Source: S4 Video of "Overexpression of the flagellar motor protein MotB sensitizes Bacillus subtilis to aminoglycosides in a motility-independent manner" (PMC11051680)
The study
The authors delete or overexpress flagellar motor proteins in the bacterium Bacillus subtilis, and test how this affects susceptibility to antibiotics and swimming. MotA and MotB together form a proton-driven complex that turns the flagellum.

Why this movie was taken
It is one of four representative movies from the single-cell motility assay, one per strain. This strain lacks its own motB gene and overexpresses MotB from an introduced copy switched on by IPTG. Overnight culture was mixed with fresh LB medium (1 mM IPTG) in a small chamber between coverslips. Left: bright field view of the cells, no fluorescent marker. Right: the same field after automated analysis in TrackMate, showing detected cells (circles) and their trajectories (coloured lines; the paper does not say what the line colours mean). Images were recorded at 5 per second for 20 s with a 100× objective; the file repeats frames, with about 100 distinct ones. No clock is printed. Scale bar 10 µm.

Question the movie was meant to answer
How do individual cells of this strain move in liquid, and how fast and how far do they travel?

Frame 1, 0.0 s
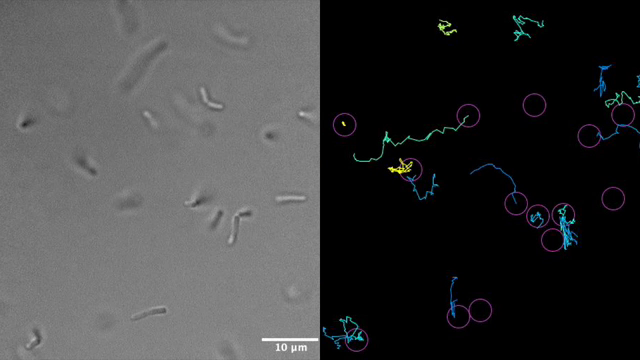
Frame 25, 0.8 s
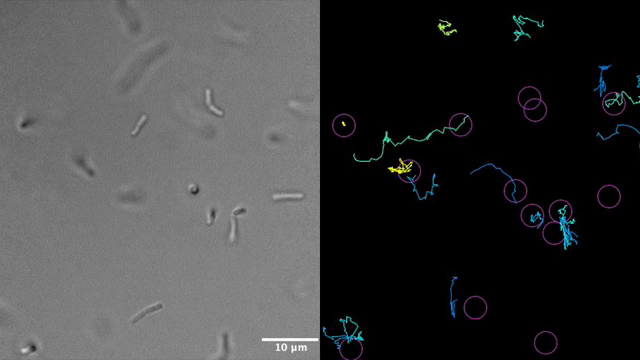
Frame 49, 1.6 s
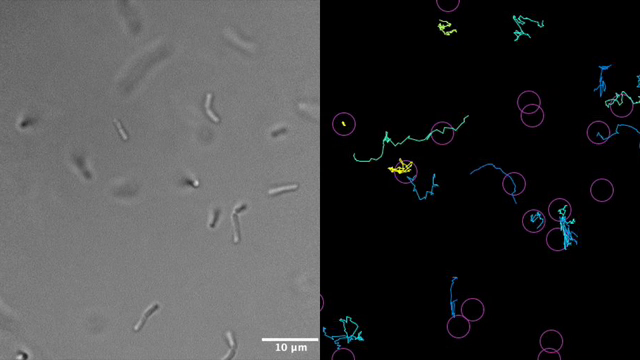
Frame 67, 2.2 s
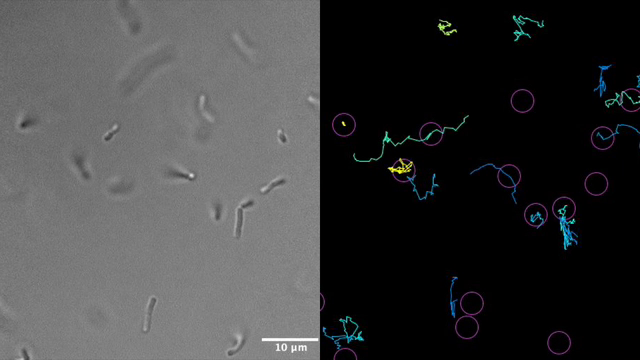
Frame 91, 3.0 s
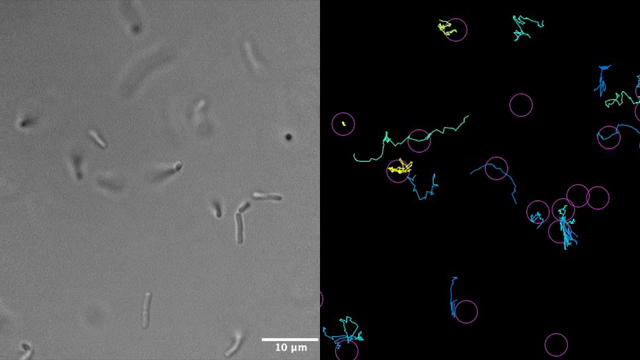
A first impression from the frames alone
A rod about 6 µm long turns roughly 80° in one direction with almost no travel, then holds its new orientation. Seen: between 0.0 and 2.8 s the rod goes from nearly horizontal (about 10-15°) through about 30°, 37°, 48° and 79° to vertical. Every sampled step has the same sense. Its projected length stays near 6 µm, so this is mostly in-plane turning and not an artefact of tilt. Its centre barely moves. It then stays within roughly 10-15° of vertical for several seconds. Established: rotational diffusion falls steeply with length; a slender-rod estimate in water gives an rms turn of only about 20° for this length and time. Inference: a bout of flagellar torque without net thrust, as a few unbundled motors could produce, is possible. If so, counting only travelling cells underestimates how many have working MotB-containing stators. The notes recorded the steepening but treated this cell as passive.

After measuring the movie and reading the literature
A long bacterium slowly turns without travelling
One long bacterium turned about 72 degrees in 2.8 seconds while staying nearly in place; the turn is real and unusually large for its length, but with one case and no equally long cell lacking the motor protein to compare, chance jostling, a motor and a local disturbance cannot be told apart.

The test that would decide the cause cannot be run here: no motB-deletion rod with a full tracking window is as long as this one. What is seen is one turn by one rod.

The turn is real. The rod's axis swings 72° in 2.8 s, its projected length stays near 6.4 µm and its detected centre stays within 0.93 µm of its start. Thirteen of fourteen steps go one way; one goes back 2.3°, above the 0.6° error on synthetic rods. It then keeps within about 26° for 7 s while drifting about 5 µm, so nothing shows it was fixed to glass.

Its size is unusual. Of rods followed for 2.8 s, 1 of 4 here and 0 of 13 in the other movies exceed three standard deviations of passive theory. Of the four at least 5.5 µm long, this one turned 72° and the rest at most 31, 14 and 11°.

Whether chance suffices depends on the yardstick. By standard theory with assumed viscosity and width, a passive rod turns about 21° rms in 2.8 s; such a turn appears somewhere in the movie in about 7% of simulations (4-35% across assumptions, 70° threshold). Shuffling the rod's own steps gives 2-5%. Against chance, this rod later turned only about half as much as theory predicts; calibrated to that, the turn is 4.8-6.6 standard deviations and the chance falls to 0.02% or less. That calibration uses few rods and leaves the event out, so it exaggerates, but it keeps other causes open.

Against a motor: the rod's centre moved no more during the turn than after it, no flagella were imaged, and the turn did not recur. Large turns by shorter rods occur in all three other movies: at least 60° in 2.8 s in 3 of 7 wild-type and 1 of 3 deletion rods, and 94° in 1.6 s in wild type overexpressing MotB. The deletion case, 66°, is only 1.9 standard deviations for its length. Neighbours turned in mixed directions with negligible drift, which excludes field-wide shear but not a local disturbance.

The paper plots translational speed only, in Fig 1D; Figs 2, 4, 5, 6, S1 and the reviewer passages show no rotation. Brownian motion of non-motile B. subtilis and much faster motor-driven turning in E. coli tumbles are published. I lean narrowly to chance (50%), with motor torque and local flow or contact about 25% each; the specific novel reading, unbundled flagella, gets 20%.

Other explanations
1. Motor torque without net thrust (about 25%; inferred). For: 13 of 14 steps one way, about 26°/s; 3.4 sigma by theory, 4.8-6.6 by the movie's own later mobility; largest length-adjusted turn among the 17 rods with full windows; strain contains swimmers. Against: 1 event in 1 rod; no flagella imaged; no extra centre motion; no repeat by this rod; pooled rotation is not higher in this strain than in the deletion (few rods). 2. Local flow, wake of an unseen cell, or brief contact with glass or another object (about 25%; inferred). For: objects out of focus are invisible, and reduced turning afterwards could reflect a wall. Against: field-wide shear is excluded, since nearby rods turned -27, +25, +7, +4, -3, +6, -31° and median drift was about 0.04 µm/s. A local disturbance is untested. 3. Tilt or focus artefact (under 3%): length and direct crops show in-plane rotation; slight added tilt possible at 1.6-2.4 s.

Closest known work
Nearest opened: PMC9069135, B. subtilis non-motile cells in suspension show Brownian motion that scales with temperature and viscosity. Same: organism and passive motion among swimmers; differs: translation, not angle, and no single-rod turn. PMC8291660 (opened): E. coli tumbles reorient cells in place by about 62-68° in about 0.1 s; same: motor-driven reorientation with little travel; differs: far faster than 2.8 s. It also gives D_r about 0.0083 rad²/s for a cell with a filament. PMC9765564 (opened): P. putida stator mutants; no match for the words searched. PMC11051680 (opened) is the source. Abstract only: PMC3329434 (tumbles as active rotational diffusion), PMC8076158 (bright-field roto-translational diffusion). Left as new: only an unproven, slow, thrust-free turn in one MotB-restored cell.

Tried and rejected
Field-wide shear: rejected, mixed neighbour turns. Repeated or spliced frames: rejected. Angle noise: 0.6° on synthetic rods. Largest automatic turn in WT/motB-OE (-125°, 5.3 sigma) is two objects merged and was dropped. Correction: the 94° WT/motB-OE track that I had dropped uninspected is a real short rod with some change of shading; leaving it out of the pooled ratio lowered that strain's value. Pooled rms relative to passive theory at 1 s lag: this strain 0.71 (event removed), WT/EV 0.81, WT/OE 0.34, deletion 0.98; at 2.8 s: 0.62, 1.47, 0.21, 0.98. These are few overlapping windows and spread widely, so no ranking is claimed and the theory is only a rough yardstick. WT/EV turns: the 81° case is a bent, flexing chain; the 76° and 64° cases are bent rods; the 57° case shows large shading changes. This movie's 61° and 60° cases include tilt or a touching object. Script errors in checks were rerun.

